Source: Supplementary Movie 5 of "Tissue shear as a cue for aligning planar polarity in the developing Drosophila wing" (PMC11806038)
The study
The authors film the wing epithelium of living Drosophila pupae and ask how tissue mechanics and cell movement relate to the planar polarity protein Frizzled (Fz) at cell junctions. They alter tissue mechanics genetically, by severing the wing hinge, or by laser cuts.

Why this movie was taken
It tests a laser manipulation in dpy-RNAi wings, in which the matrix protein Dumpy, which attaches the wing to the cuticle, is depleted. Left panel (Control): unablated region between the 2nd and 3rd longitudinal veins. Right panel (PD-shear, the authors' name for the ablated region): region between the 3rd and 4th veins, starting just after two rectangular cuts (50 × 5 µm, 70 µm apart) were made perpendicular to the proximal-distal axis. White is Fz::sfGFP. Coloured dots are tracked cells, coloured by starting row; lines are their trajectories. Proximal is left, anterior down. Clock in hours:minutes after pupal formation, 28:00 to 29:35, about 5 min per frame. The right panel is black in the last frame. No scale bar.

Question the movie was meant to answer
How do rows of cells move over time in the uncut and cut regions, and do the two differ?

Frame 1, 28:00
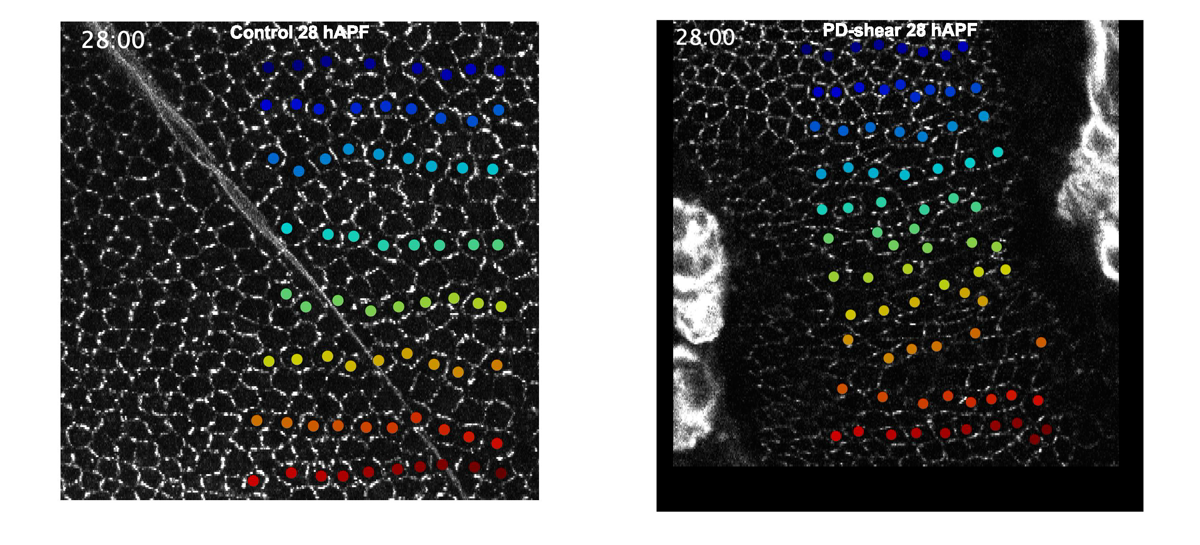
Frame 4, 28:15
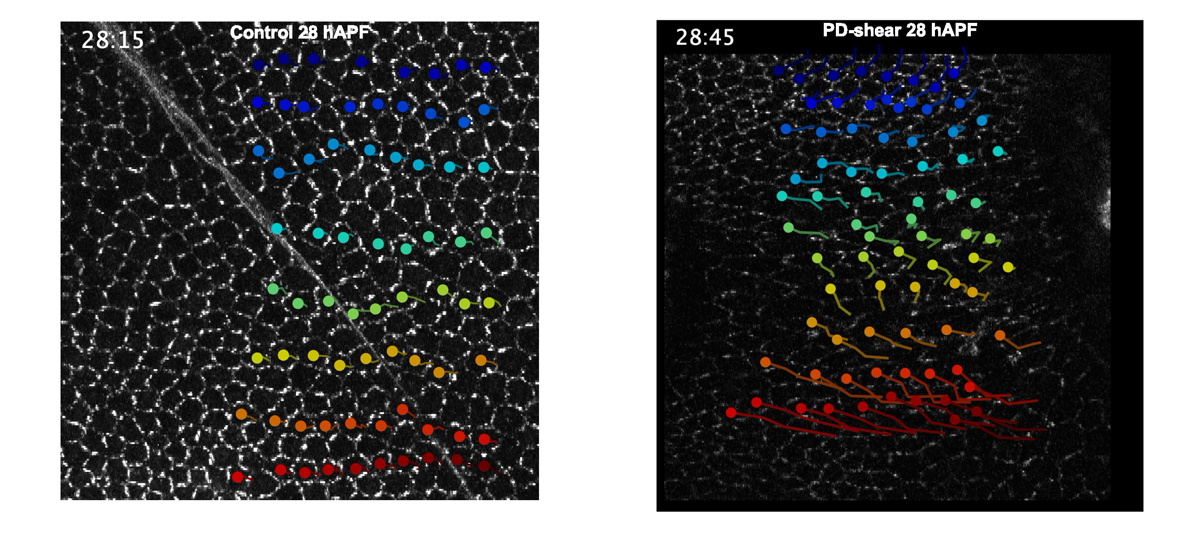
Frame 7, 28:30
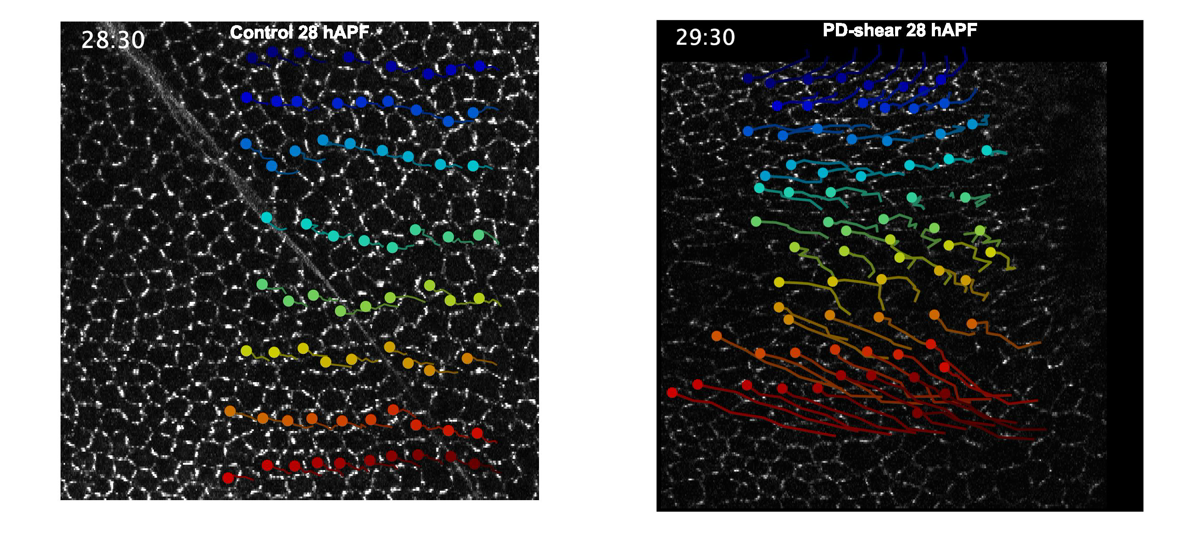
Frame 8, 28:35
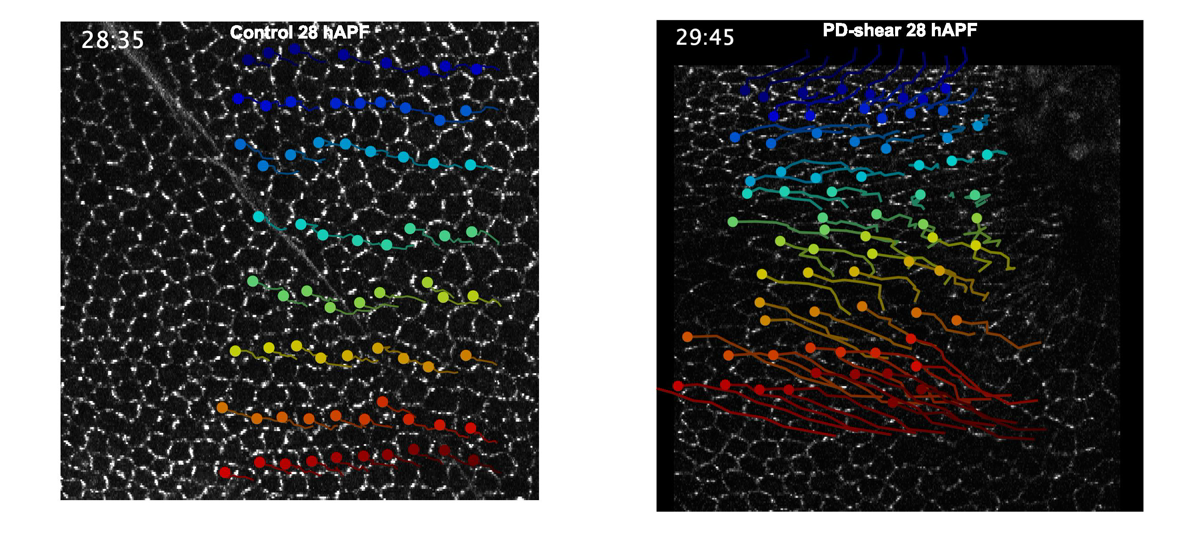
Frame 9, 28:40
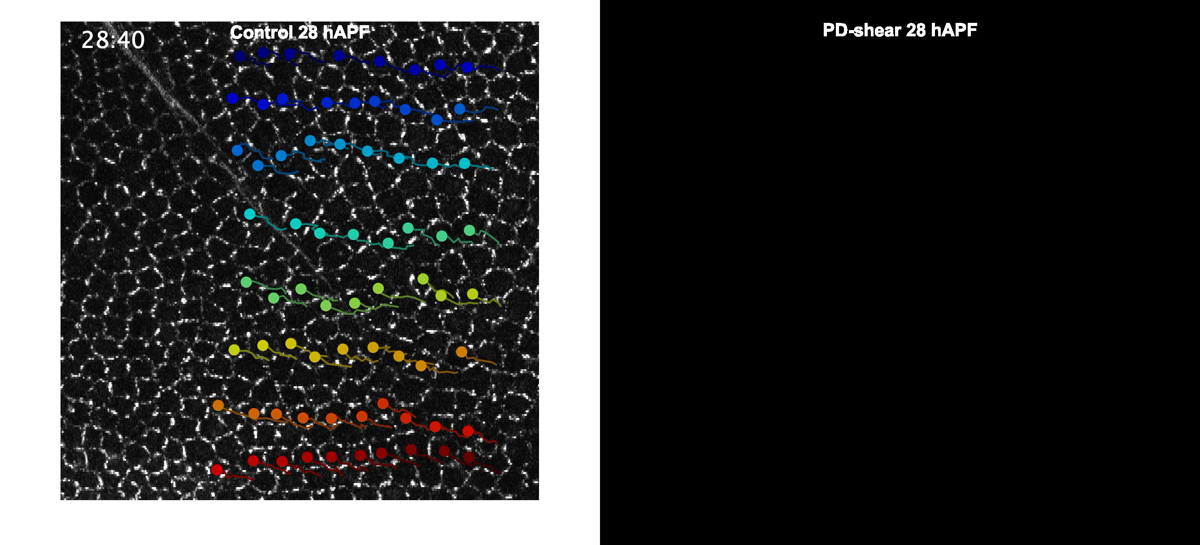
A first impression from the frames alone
Sliding runs opposite to simple retraction from the two cuts. At 28:00 the distal damaged material lies beside the posterior half of the bridge, and the proximal material beside the middle and anterior rows. If the sheet were simply under proximal-distal tension, posterior rows freed distally should snap proximally and anterior rows freed proximally should retract distally. The frames show the reverse: the most anterior rows rush proximally, toward or past the proximal gap, while posterior and middle rows lag. Inference: the proximal cut may remove resistance ahead of the anterior rows while the distal cut shields posterior rows from a push behind them, so flow may be partly pushed, not only pulled by the hinge. Alternatives are contraction of the proximal wound edge, or debris that does not mark the true cut ends. This reverses the simple recoil reading in the notes, and the difference between rows survives image realignment.

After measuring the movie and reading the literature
Cut wing: front rows slide toward their wound
In one filmed fly wing with two staggered laser cuts, the anterior cell rows slide quickly toward the cut beside them while the strip between the cuts is stretched, which fits pulling by closing wounds (the authors' account) better than pushing from behind, although the cause was not tested.

No mirror-offset cut, same-region uncut control, seconds-scale film or myosin marker exists for this experiment, so its cause is untested; and the one extension I could test, the AP-cut movie, goes against the explanation I prefer.

What is seen is clear, in one wing. The cuts are staggered: proximal damage flanks middle and anterior rows, distal damage posterior and middle rows, as the published figure outlines. Over 1.75 h, 65 of 77 tracked cells show proximal displacement rising from 34 px in posterior rows to 136 px in anterior rows, while the uncut panel is nearly flat. Images were realigned by rigid shifts, so absolute speeds are uncertain, but the difference between rows is not.

The push reading fails its simplest test. Cells shoved from behind should bunch up. Instead all three zones lengthen along the proximal-distal axis in the first 15 min, and leading red cells outrun trailing ones, 149 against 118 px. Lengthening later weakens, and one zone's interval over 30 min includes zero. Removed resistance with a distant pull would also lengthen rows and is not excluded.

The inferred cause is traction by contracting wounds, mainly the proximal one on the anterior rows. The authors say as much: tissue contraction induced by the wounds and cells moving to the wound margin under contraction forces; Fig. 5b plots the row speeds. Cells also move toward small wounds in other pupal wings. So the supposed reversal is a response on the scale of an hour, not recoil, which would be over before frame 1.

Evidence against is real. Posterior rows go distally only relative to the mean; even their distal third ends 19 px proximal. At 16 h the cut region is not stretched along this axis, and its uncut control has a gradient of the same sign, -0.103 against -0.143 per hour. In the AP-cut movie, 61 tracked cells drift weakly away from the flanking cuts and are not stretched toward them. The authors' halted first 30 min does not match the fast first interval here. A regional flow bias amplified by the cuts thus remains a serious rival at about 0.3, against 0.55 for wound pull. The observation stands, the push interpretation does not, and most of the account is already in the source paper.

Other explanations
(1) Push from behind with shielding (first reader): 0.05. FOR: fastest rows lie beyond the distal cut's anterior end. AGAINST: a push should shorten rows, trailing cells faster; 3 of 3 zones lengthen in interval 1 and red leading cells are ahead. Not excluded: removed resistance ahead combined with a distant pull, since both would also lengthen rows. Forces were not measured.
(2) Pre-existing regional gradient or rotation, amplified or released by cuts: 0.3 (raised). FOR: uncut 16 h control (68 cells) has dvx/dy -0.103/h [-0.118, -0.089], same sign as cut 16 h (54 cells) -0.143 [-0.180, -0.113]; AP-shear (61 cells) dvy/dx +0.038 [0.031, 0.045] has the same rotation sense, opposite to wound pull. The 28 h control is from another vein interval. AGAINST: that control is nearly flat, dvx/dy -0.011 [-0.019, -0.003]; in cut 16 h dvy/dx is -0.016 [-0.030, -0.001], not the sign expected of rigid rotation.
(3) Elastic recoil away from the cuts: 0.02 at these times; sign opposite for anterior rows. May have occurred before frame 1. It would fit Movie 6's sign.
(4) Registration, tracking or debris artefact: 0.03. AGAINST: a rigid shift cannot make a row gradient, and the published profile agrees.
Remaining 0.05: other or mixed causes.

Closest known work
PMC11806038 (source; opened, passages and figures) is nearest: same data, row gradient, staggered cuts and wound-contraction account. Left over: no sign test of the offset.
PMC11449448 (opened, passages) is the nearest other paper: after laser wounds in the pupal wing, cells up to 50 um behind the edge of small wounds move toward the wound. Same direction; differs in single wounds, earlier stage, and no staggered cuts or dpy-RNAi.
PMC4574473 (opened, passages): severing the wing margin from cuticle gives retraction in seconds and altered shape; Dumpy supplies counterforce. Same tissue and tension framework; differs in cutting margin attachments, not the blade.
PMC10843330 (search opening only; not opened): pupal wing mechanics.
Left as new: only the row-stretch measurement against pushing and the mismatch of sign between PD and AP cuts, each from one wing.

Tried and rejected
Rejected: realignment as cause of the row gradient (rigid shifts); debris not marking the cuts (Fig. 5b); push from behind as main cause (3 of 3 zones lengthen). Tested and failed: wound pull as a general rule (Movie 6); PD stretch in Movie 7 (-0.070/h). Failed methods: automatic AP wound outlining (title and white background) and the first field-bounds scripts, replaced by texture. Not done: flow of untracked tissue anterior to the cuts; tracking checks by hand; quantifying Movies 2 and 3.

